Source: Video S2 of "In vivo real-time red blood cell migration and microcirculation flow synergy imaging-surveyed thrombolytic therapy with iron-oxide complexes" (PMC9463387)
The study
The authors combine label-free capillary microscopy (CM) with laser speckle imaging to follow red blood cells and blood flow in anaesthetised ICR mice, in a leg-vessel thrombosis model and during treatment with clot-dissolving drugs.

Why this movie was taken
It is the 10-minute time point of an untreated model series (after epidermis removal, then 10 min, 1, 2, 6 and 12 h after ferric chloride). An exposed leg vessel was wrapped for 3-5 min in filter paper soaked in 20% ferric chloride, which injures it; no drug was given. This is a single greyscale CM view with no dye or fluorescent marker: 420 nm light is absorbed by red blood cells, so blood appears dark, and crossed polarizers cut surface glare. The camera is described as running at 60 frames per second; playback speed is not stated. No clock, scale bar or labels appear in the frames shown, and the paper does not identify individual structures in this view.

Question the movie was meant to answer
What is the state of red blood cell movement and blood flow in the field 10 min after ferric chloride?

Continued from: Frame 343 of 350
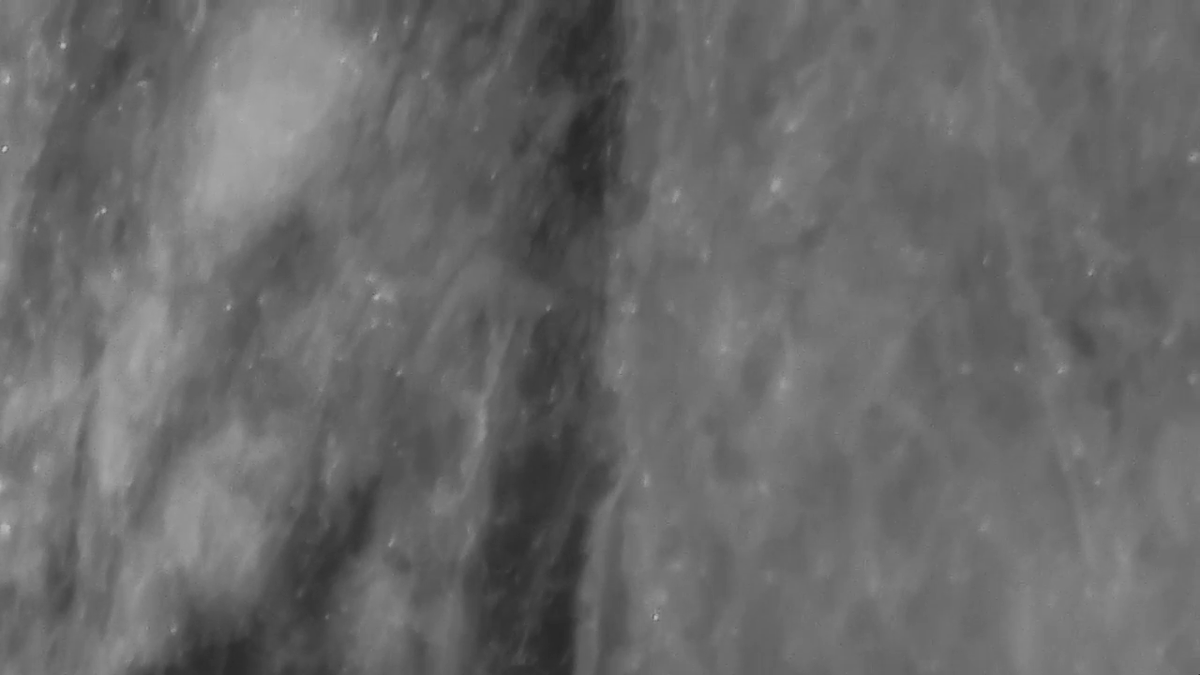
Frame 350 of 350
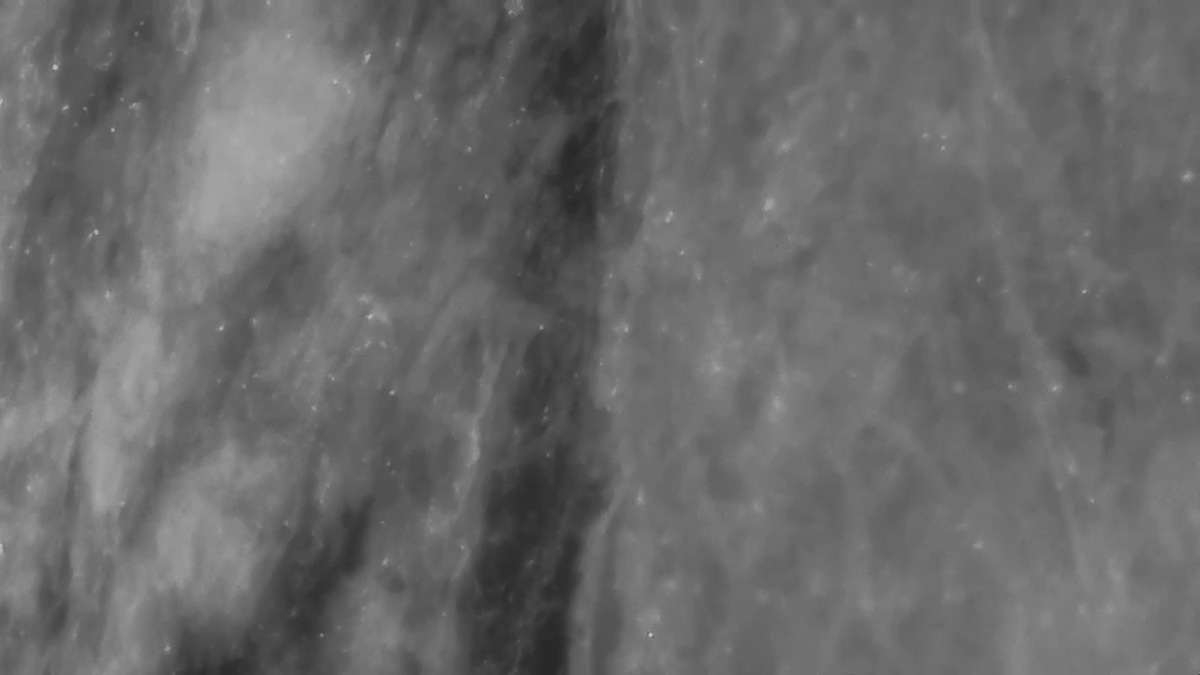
The leg tissue brakes almost to rest, and the red cells still show no transport of their own. The largest step comes first, the pace then halves and falls to a slow creep for about three frames, and the tissue almost stops on the last step. Patch side, band and the tissue across the vessel travel almost equally, without recoil, so this is the end of the last push. It does not establish a breathing rhythm.

With the leg nearly still, sharper detail returns. The dense blood beside the pale wedge and the paler gap farther along keep their places against the wall, and no clump or gap advances past them. The patch's strip neither spreads nor clears.

Across the movie, then, the vessel stays blood-filled while only the tissue visibly moves. Stalled blood after ferric chloride injury is probably the best reading, although fast or evenly packed flow could escape this contrast. No clot is directly identified, since overlying fibres could explain the pale regions; laser speckle imaging would test the flow more directly.

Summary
Red cells supply most of the contrast because haemoglobin absorbs 420 nm light, so darkness reports blood content rather than flow. Normally, intact endothelium keeps blood moving; in carotid ferric chloride models, oxidative injury strips endothelium and platelet clots are reported to close the vessel in 5 to 30 minutes [PMC4116643].

Here, ten minutes after exposure, a long vessel-like band, a rounded pocket and a broad patch stay dark whenever they are in view (350 frames, about 5.8 s if playback is 60 per second). Leg tissue and blood shift together along the vessel axis in uneven surges (frames 1-139), turn back with sideways drift, jolt once (227-230), nearly rest (about 241-253), turn again near 255, and continue in pushes to 350. Surge spacing varies from about 3 to 18 frames, so these shifts establish no heartbeat or breathing rhythm; settling or handling could explain them.

The band's uneven filling and its pale wedge, well exposed by frame 98, keep their places against the vessel edge. No red cell clump or gap visibly travels, and the patch neither visibly spreads nor drains.

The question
Partly answered. Ten minutes after ferric chloride the vessel remains blood-filled, but I detected no red cell transport. Stalled or greatly slowed blood is probably the best reading. The strongest evidence is the near-rest from 241: over fourteen frames the band's fine pattern lasts as well as that of patch-side tissue (correlation about 0.97 in both), and slow stretches at 191-208, 222-227, 292-301 and 345-350 agree. A moving pattern about 40 per cent as strong as the visible one would have shown; one 20 per cent as strong would not. Surges such as 227-230 smear detail and test flow poorly. Fast, evenly packed or deep flow could escape detection.

In the series' pre-injury film (Video 1), the pattern inside the main vessel changes faster than in adjoining tissue over five to seven frames, as moving blood could cause. That contrast supports slowed blood here, but the pre-injury vessel is very dark with weak, blocky texture, so compression may contribute, and I could not confirm that it shows the same stretch. This movie identifies no clot, cannot measure flow speed and cannot by itself show that ferric chloride caused the apparent stasis.

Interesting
First, the pale wedge stays anchored with dark blood on both sides whenever it is in view (frames 98-350). It is probably connective tissue over the vessel, though a platelet-fibrin clot could look similar. The band is also paler relative to its surroundings than in the pre-injury film, through surface haze, iron-altered tissue or fewer red cells. My confidence is moderate for overlying fibre; platelet and fibrin labelling with optical sectioning would test it.

Second, dark material lies mostly on one side of the vessel, while tissue across its sharp edge is mostly pale, with one faint grey area (frames 1, 88 and 222). The one-hour film (Video 3) appears to show the same patch, pocket and strip with nearly the same outlines, which argues against continuing leakage or rapid clearance. Blood held in side vessels, an early leak confined by a tissue plane, or ferric deposits, which also absorb blue light, remain possible. My confidence in any one is low; an intravascular tracer, and iron and red cell histology, would separate these.

Third, a pale line and fainter grey strip run beside the sharp vessel edge (frames 88, 222 and 279). They could be vessel wall with adventitia, a nerve, or a companion vessel holding few red cells. My confidence in any identity is low; endothelial and nerve staining, plus registered laser speckle imaging, would identify it and test for flow.

